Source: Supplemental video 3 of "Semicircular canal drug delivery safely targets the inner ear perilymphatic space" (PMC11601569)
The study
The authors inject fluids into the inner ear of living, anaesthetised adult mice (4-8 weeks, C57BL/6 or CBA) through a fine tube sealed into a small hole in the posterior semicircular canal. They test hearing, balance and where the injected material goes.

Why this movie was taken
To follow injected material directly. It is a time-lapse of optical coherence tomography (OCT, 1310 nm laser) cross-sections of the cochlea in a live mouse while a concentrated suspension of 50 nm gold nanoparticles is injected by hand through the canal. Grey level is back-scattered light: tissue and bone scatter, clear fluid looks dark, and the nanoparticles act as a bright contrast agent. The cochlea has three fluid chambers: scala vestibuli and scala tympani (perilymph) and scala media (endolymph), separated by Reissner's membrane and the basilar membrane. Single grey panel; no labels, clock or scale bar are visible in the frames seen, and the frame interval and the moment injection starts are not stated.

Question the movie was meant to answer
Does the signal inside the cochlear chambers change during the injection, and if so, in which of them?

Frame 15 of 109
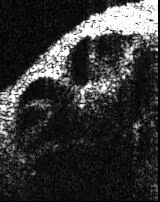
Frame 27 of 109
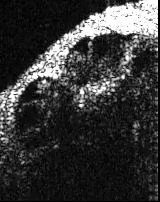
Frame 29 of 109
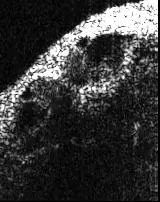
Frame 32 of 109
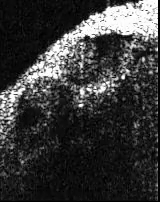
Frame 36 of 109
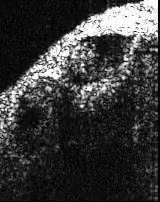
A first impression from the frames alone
The last fluid displaced sits in the same anatomical corner in both turns, which argues against simple gravity layering. The frames show the last clear wedge of perilymph against the bone beside Reissner's membrane's outer attachment in both turns. The two turns are oriented differently. In the upper turn the wedge is the shallowest part of scala vestibuli. In the lower turn it lies at the lateral side, while grainy fluid already reaches the shallow roof beside the modiolus at frames 25-28. If dense gold simply settled along the beam, the lower turn's roof should be among the last places to fill. A shared anatomical position instead suggests (inference) slow flow in an acute corner, with faster flow along the shorter modiolar side of the spiral. The earlier notes offered density layering or wall drag as equal guesses; the lower turn favours flow geometry. If real, an injected drug would reach the modiolar side first and the lateral corner last.

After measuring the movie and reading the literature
Injected fluid reaches the cochlea's outer corner last
In one movie of one living mouse, gold particles pushed into the inner ear filled both visible sections (2 of 2) of the cochlea's upper fluid channel from the inner side and left a last clear pocket at the outer corner, a pattern that one flat layer of heavy fluid does not fit, although the cause was not tested.

The tests that would decide the cause, a change of head tilt, a density-matched suspension and a constant pump rate, cannot be run on this single movie. What can be checked is the filling order, and it is real in 2 of 2 scala vestibuli sections of one mouse.

In the lower turn, fluid brightened first at the modiolar end (frame 24), then along the modiolar roof (27), and last in the corner between bone and Reissner's membrane (31). In the upper turn, the deep modiolar half led and the outer corner came last, at 30-31. The wedges are plain in raw frames; drift is below one pixel, and bone, air and endolymph stay constant. The published labels identify the upper turn; anatomy of the lower turn is my reading.

A flat heavy layer should leave parallel interfaces. At frames 26-28 the two remnants point 84-161 degrees apart at every smoothing and threshold tried (36 of 36), and a simulated flat layer with real speckle was recovered correctly in both chambers. Beam-axis layering also fails in the lower turn, where the last corner is deeper than roof that filled earlier.

Several results limit this. At frame 25 the gap is only 34-80 degrees. At a strict 70% threshold, the strip along Reissner's membrane fills as late as the corner, so an acute-corner effect is less secure than a lag on the membrane side. One shared tilted line still classifies 0.82 and 0.73 of pixels at frame 26, against 0.88 and 0.86 for separate lines. Upper scala vestibuli and scala tympani agree with simple depth order, so the case against gravity rests on the lower chamber alone. Gravity with a tilted head remains a possible contributor, and the injectate, in 0.1 mM PBS, is not known to be heavy.

The first reader's mechanism, faster modiolar and slower corner flow, is therefore plausible but untested. Wall distance predicts arrival poorly, and an eccentric stream from an uneven hand injection would look the same.

The paper reports only which chambers filled. Figure 6 gives endpoints from one turn, Figure 8 draws uniform filling, and the supplement adds no filling order. The nearest paper opened, PMC11720183, filmed the same kind of infusion at constant rate without describing order within a chamber in the passages read; PMC6833940 modelled an uncoiled pipe. What is left as new is the direct view of uneven filling across a living cochlear turn, in one animal. Reading the PMC11720183 video is the cheapest next test.

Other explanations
1. Density layering with vertical along the beam: about 5%. Lower SV contradicts it (rho 0.17), though upper SV and ST fit it.
2. Layering with a tilted vertical, possibly with a moving, non-flat interface: about 20% as main cause, and not excluded as a contributor. Ordering along 120-130 degrees is 0.81-0.84, 0.71-0.73, 0.74-0.76 against each chamber's best tested 0.87, 0.80, 0.82; a shared line classifies 0.82/0.73 at f26. Against: a flat static common interface would be recovered as parallel and is not. Stokes settling of single 50 nm gold spheres is about 25 nm/s (my calculation). Injectate density is not reported; the 0.1 mM PBS vehicle is lighter than perilymph, so even the sign of buoyancy is unknown.
3. Eccentric stream carried from upstream by the uneven hand injection: about 22%. Gives the same picture; the movie cannot separate it from flow geometry.
4. Symmetric wall drag: about 3%. Modiolar walls fill early; rho -0.14 to -0.20.
5. Optical artefact: about 5%. Static controls flat, drift under 1 px, wedge later brightens strongly.

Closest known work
Nearest: PMC11720183 (opened by passages): overlapping authors, continuous OCT video of gold nanoparticles entering SV and ST through the same canal at 0.5 uL/min. Same preparation and readout. Left as new: the order of filling within each chamber, which the passages read do not describe; its video could not be opened here and may show it.
PMC6833940 (opened by passages): dye after the same injection and a 2D laminar model of an uncoiled pipe; relatively uniform adult distribution along the cochlea; no coiling or inner-outer profile in passages read.
PMC11601569 (source, opened): endpoint chamber intensity only.
PMC5651805 (abstract only): sideways displacement of dyed flows in curved microchannels; different regime.
PMC11737868, PMC6497751 (abstracts only): stirring or diffusion along the cochlea.

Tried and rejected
One linear gradient for all chambers peaks at 110 degrees with r only 0.45-0.52. Beam-axis layering fails in lower SV; wall distance weak everywhere. Suspicion that chamber elongation forced the angles rejected by the simulated flat interface. Smoothing and threshold sweep: angle gap robust at f26-28, weaker at f25; corner-last order not robust at 70%. After f29 remnants are too small for stable angles. Other movies irrelevant. Ten searches gave no paper on within-scala filling order.

